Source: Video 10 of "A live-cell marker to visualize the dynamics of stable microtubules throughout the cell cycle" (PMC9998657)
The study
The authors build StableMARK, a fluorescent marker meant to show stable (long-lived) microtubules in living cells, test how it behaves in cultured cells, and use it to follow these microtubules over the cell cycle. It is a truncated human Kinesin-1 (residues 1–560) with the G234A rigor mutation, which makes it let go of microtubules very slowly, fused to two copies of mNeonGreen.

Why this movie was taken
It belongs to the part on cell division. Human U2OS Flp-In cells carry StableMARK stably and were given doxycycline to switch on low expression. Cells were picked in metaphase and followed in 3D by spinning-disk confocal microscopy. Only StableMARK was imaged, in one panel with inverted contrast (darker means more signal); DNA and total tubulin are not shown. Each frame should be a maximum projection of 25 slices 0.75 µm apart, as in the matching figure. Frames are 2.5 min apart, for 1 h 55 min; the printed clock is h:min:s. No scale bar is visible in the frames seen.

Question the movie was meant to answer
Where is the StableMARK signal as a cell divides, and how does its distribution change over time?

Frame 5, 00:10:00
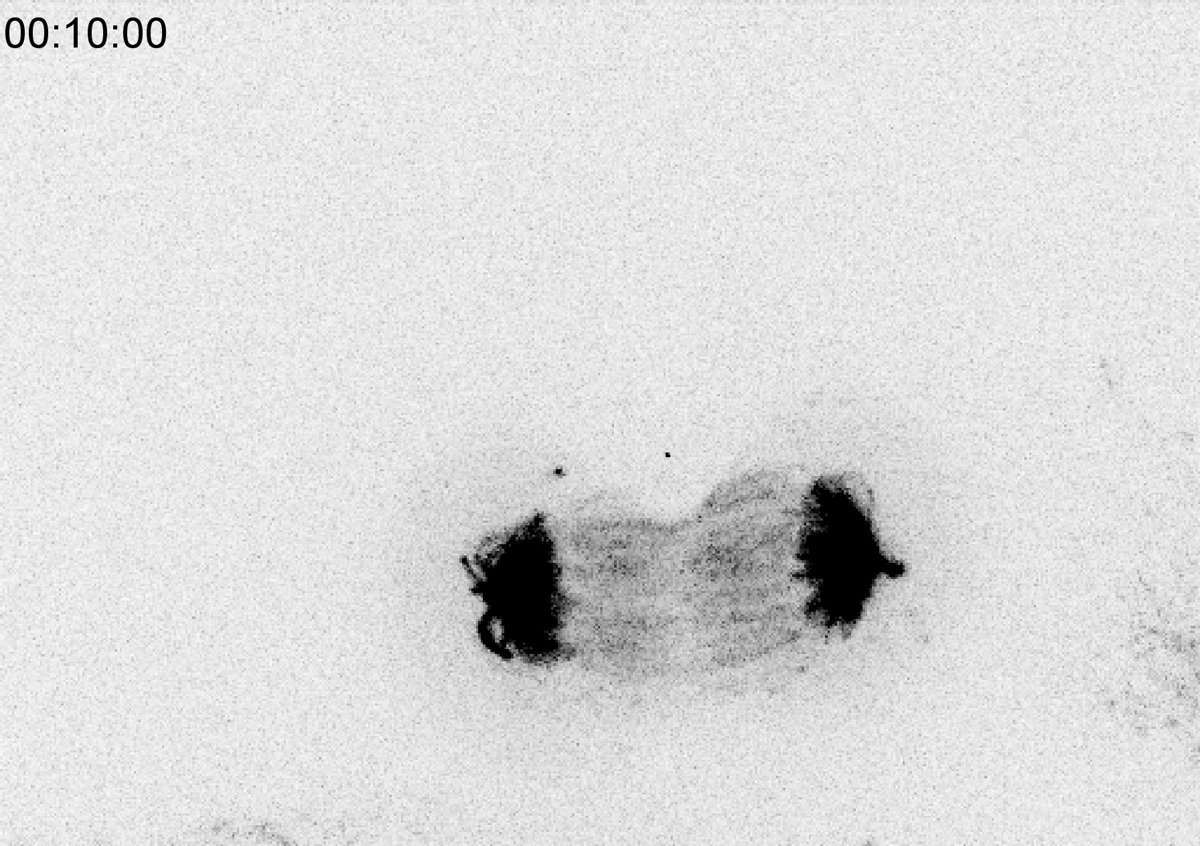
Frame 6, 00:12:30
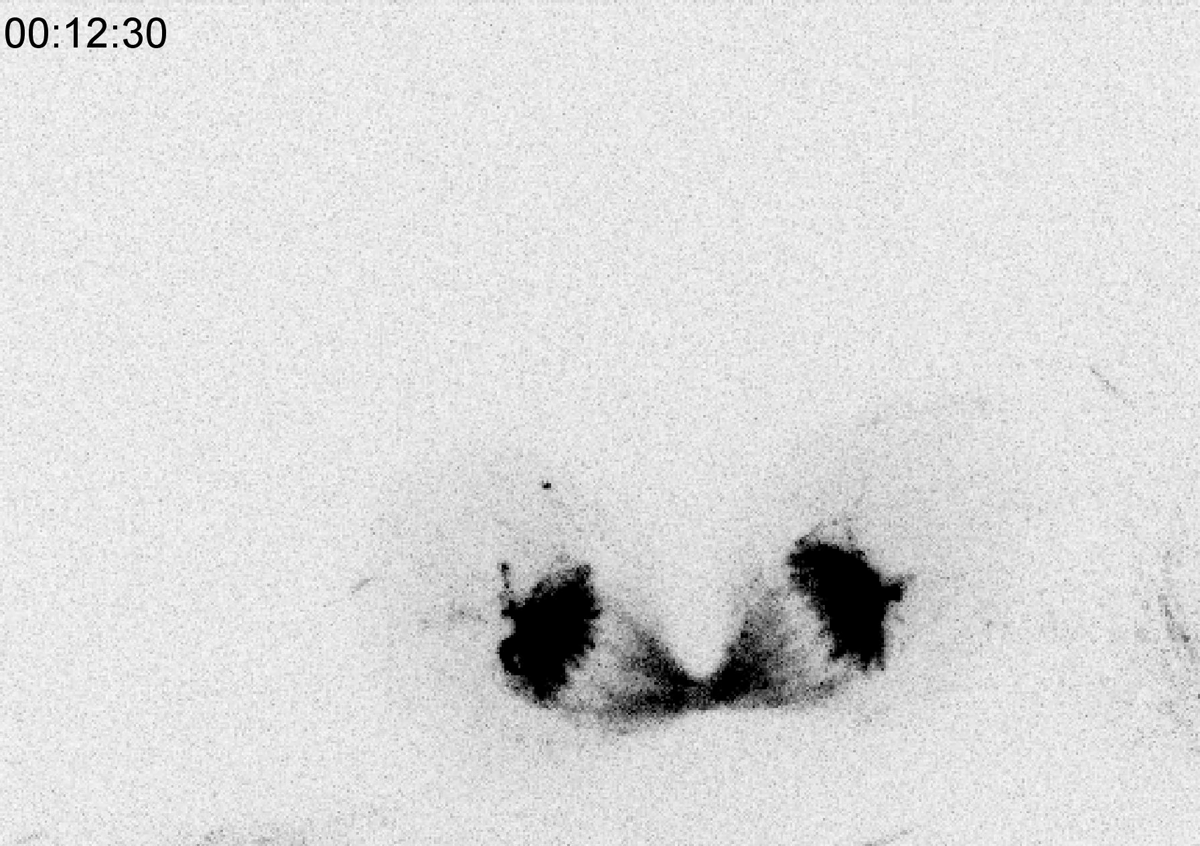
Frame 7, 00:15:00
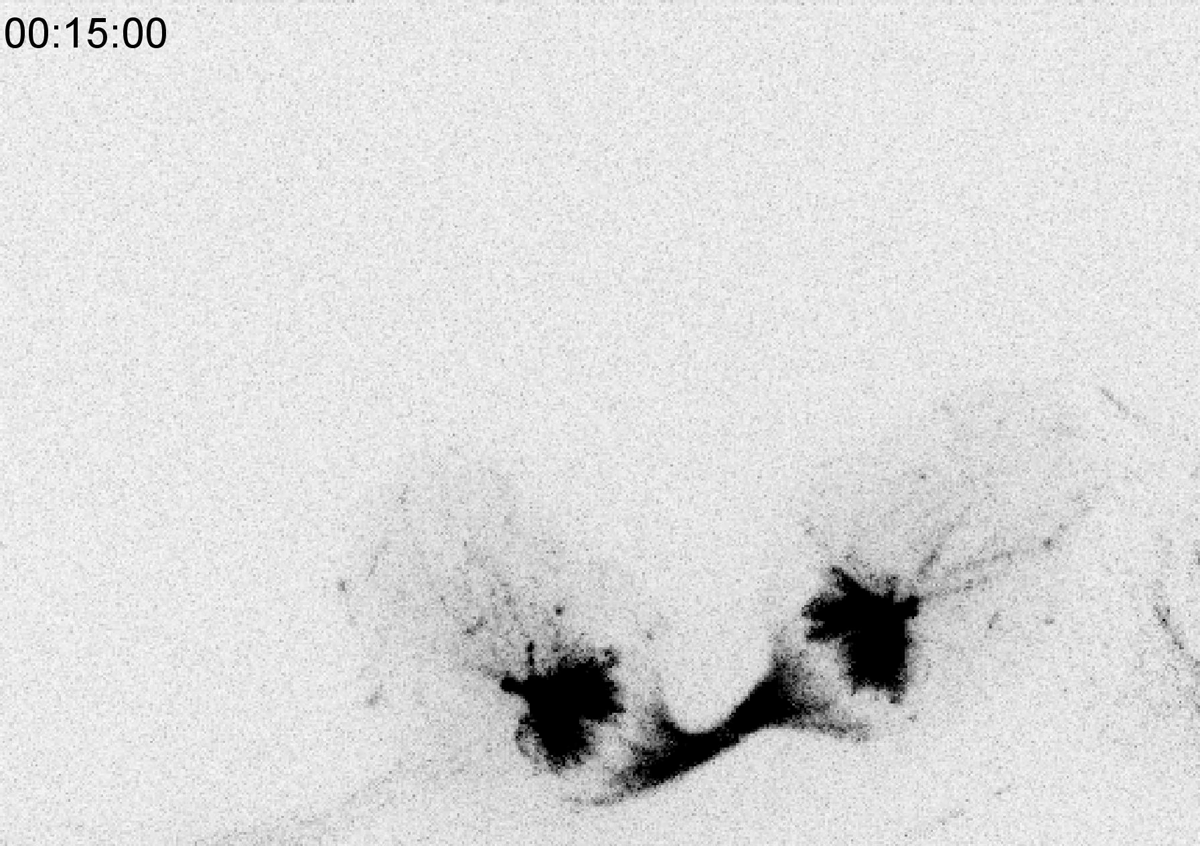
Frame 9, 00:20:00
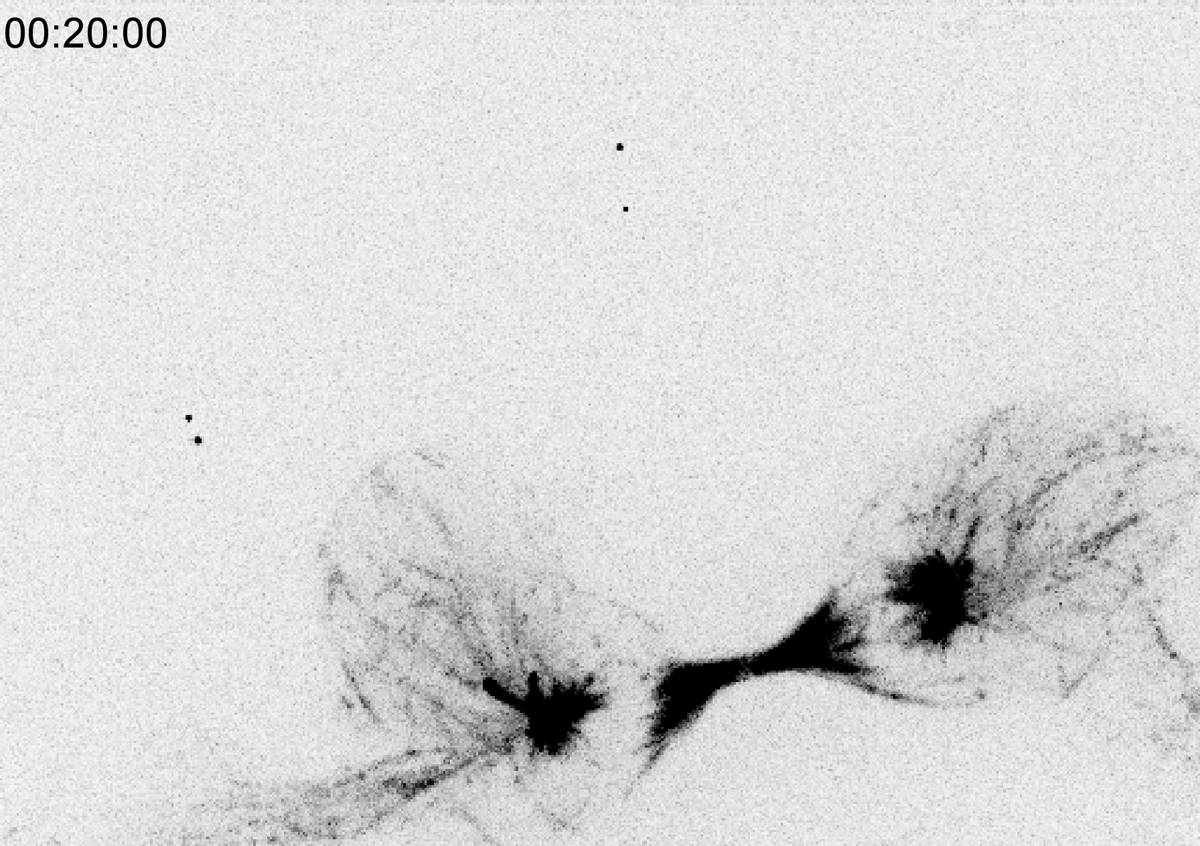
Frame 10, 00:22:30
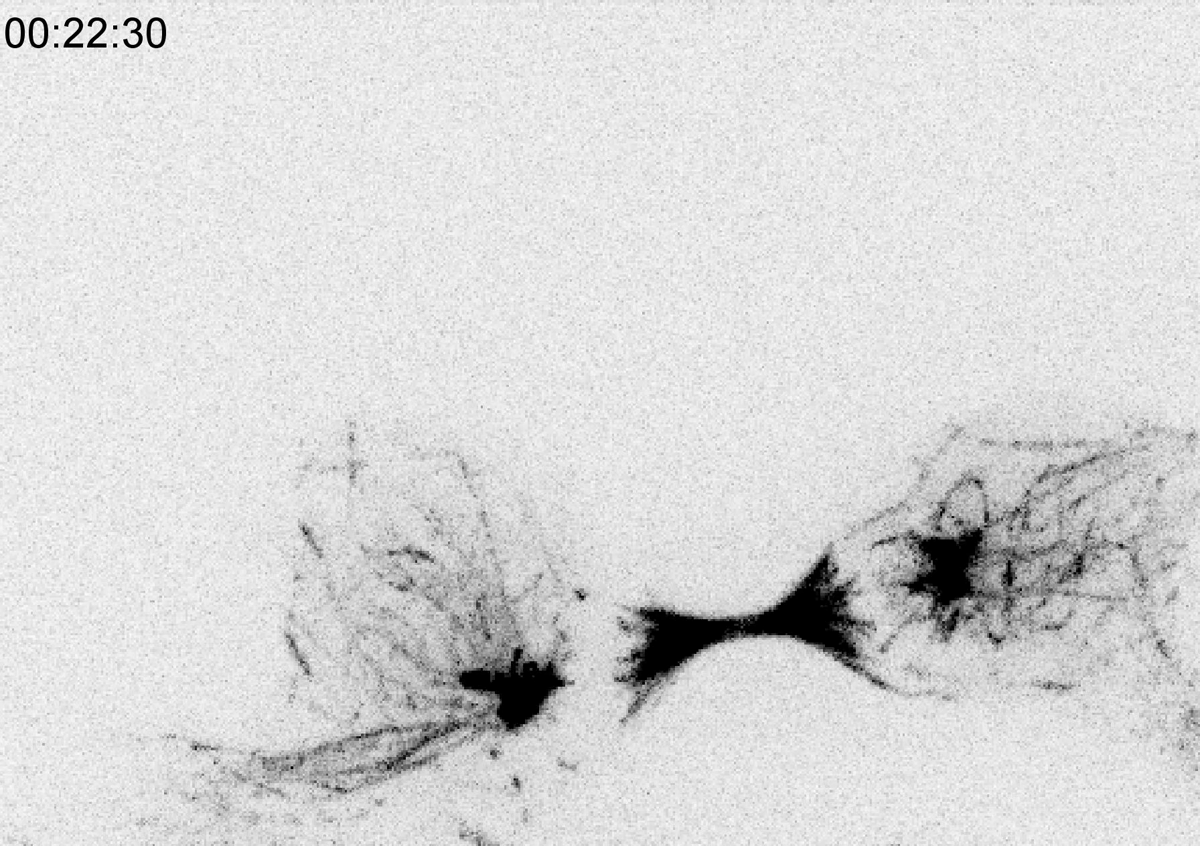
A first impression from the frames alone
Marked filament fans span about a spindle length within one or two frames, so the marker may label very young microtubules. Frames show almost no marked cytoplasmic filaments at 00:12:30, only faint hints, and broad fans from both poles at 00:15:00, reaching about one metaphase spindle length. If these are new polymers, many are only minutes old when marked. Inference: at mitotic exit StableMARK may report a permissive lattice state, or excess marker released from spindle fibres, rather than age alone. Alternatively, unmarked astral microtubules already existed and became bindable when Cdk1 activity fell. Either reading affects how the marker is interpreted.

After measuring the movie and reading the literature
Stable-microtubule marker suddenly outlines fans after division
In one dividing human cell, a marker thought to label only long-lived microtubules faintly lights up broad fans of filaments at both spindle poles within about 2.5 to 5 minutes, but the movie cannot tell whether those filaments are newly grown or were already there unmarked.

The test that would decide the claim, tubulin imaged together with StableMARK through telophase, does not exist in these files. What follows is one cell (1 of 1, both poles).

When a cell leaves mitosis it rebuilds its interphase microtubule network. StableMARK is meant to show long-lived microtubules. The first reader noticed marked filaments appearing very quickly around both poles, and that is correct. Away from the furrow, detected filament length (left/right) is 20/30 px at 10:00, 78/60 at 12:30, 479/351 at 15:00 and 1042/787 at 17:30. Earlier frames give 20-102 px. Background and noise do not change. The fans reach about 8.5-13 um, 0.6-0.95 of the spindle span in frame 1, and a few short filaments are visible at 12:30.

Does the marker therefore label very young microtubules? The movie cannot say. Growth would be fast enough: 2-5 um/min is needed, and interphase EB3 growth is about 11-12 um/min. The authors themselves call these 'new MTs'. But the paper's unlabelled cells, one shown per stage, have polar microtubules in the tubulin channel in anaphase and early furrowing, when acetylated tubulin marks almost only spindle and midzone. At bridge stage a larger tubulin fan carries a faint acetylated copy. I favour an existing, remodelling aster that starts to take up marker (about 55%) over mainly new polymer (about 35%). The readings overlap, because an aster can persist while its polymers turn over. The marker also samples all interphase microtubules for about 0.65 s, so faint decoration need not be stable binding.

One weak measurement bears on this. Matching filament patterns 2.5 min apart, frames 7-9 are near the mismatched control (0.33-0.35 against 0.30-0.31) while frames 30-44 are above it (0.50-0.52 against 0.37-0.39), also after dimming late frames. Against it: when patterns may rotate, the late control fades at frames 24 and 44 (0.51 against 0.49; 0.53 against 0.49), and frame 9 shows some matching. The daughters also move and change shape. Video 3, one interphase cell under TIRF, gives 0.63 for StableMARK and 0.37 for tubulin, a loose comparison. Release of marker from spindle fibres cannot be measured because they are saturated. Nothing here tests Cdk1 or any other mechanism.

The source reports the event in words and in Fig. 8C, without the 15:00 frame. It gives no onset time, extent or persistence that I found. Eight searches found no closer report. This is a real, already described event with an open caveat about what the marker means at mitotic exit.

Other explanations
(a) Mainly newly grown polymer, marked within minutes: about 35%. FOR: 10-13 um in 2.5-5 min needs about 2-5 um/min, below the interphase EB3 rate of about 11-12 um/min (Fig. 4F, read by eye); source text says 'new MTs decorated by StableMARK'; the stage 2 to stage 3 difference in Fig. S6B. Low frame-to-frame matching fits fast turnover: frames 7-9 score 0.33, 0.33, 0.35 against mismatched 0.30, 0.31, 0.30; frames 30-44 score 0.50-0.52 against 0.37-0.39; late frames dimmed to 35% score 0.51-0.53 against 0.36-0.40. AGAINST that test: with rotation allowed, frames 7-9 score 0.37, 0.39, 0.43 against null 0.39, 0.38, 0.40, but the positive control also weakens or fails (frame 24: 0.51 against 0.49; frame 44: 0.53 against 0.49; frame 36 holds, 0.57 against 0.45). Frame 9 and 10 do show some matching (fraction above 0.55: 0.23 against 0.03 and 0.33 against 0.20). Cell movement and rounding also destroy matching. Video 3 (1 cell, TIRF, flat, different scale) gives StableMARK 0.63 and tubulin 0.37 at 2.5 min, only a loose comparison. (b) Marker released from dissolving spindle fibres: about 35% as a contributor, compatible with either reading above; untestable because remnants are clipped. (c) Focus, display or neighbour artefact: under 3% for the fans; about 20% that the lower-left extension partly overlaps a neighbour's signal visible in frames 1-6. (d) Marker-induced stabilisation in telophase: about 10% as a contributor; low-expression controls were in interphase. The main reading, (a) and 'other' (about 10%) are the exclusive set; (b) and (d) are add-ons.

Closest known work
Nearest: PMC9998657 (source, opened): same fans in the same movie, described as new StableMARK-decorated microtubules. Left as new: only onset within 2.5-5 min, extent, a weak persistence test, and the caveat about age. PMC11471893 (opened in part): StableMARK microtubules have expanded lattices; a keyword search of its text for mitosis, anaphase and telophase gave no relevant passage. PMC8065111 (opened, passages): anaphase astral microtubules act at the cell poles; no stability marker. Abstract openings only: PMC2749942 (kinesin-1 prefers a stable subset, COS cells) and PMC13121839 (polyglutamylation and remodelling in telophase). 8 searches found no paper timing a rigor-kinesin marker on polar fans at mitotic exit; a short search is not proof of absence.

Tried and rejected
Adaptive ridge threshold failed at frames 9 and 16 because specks entered the control box; replaced by a fixed threshold. First persistence test, small window: frames 7-12 0.32-0.39 against 0.29-0.34; too few patches (2-6) at frames 6-7. Repeated with a wider window and dimming and with rotation; the rotation version weakens the positive control, so persistence is kept as suggestive only. Marker release budget abandoned: clipped remnants. Whole-frame signal rises from 9.4 to about 18 million by frames 17-20, but clipping makes it uninterpretable. Gain 2 view hid the fans. V1 and V9 were viewed only, not measured.

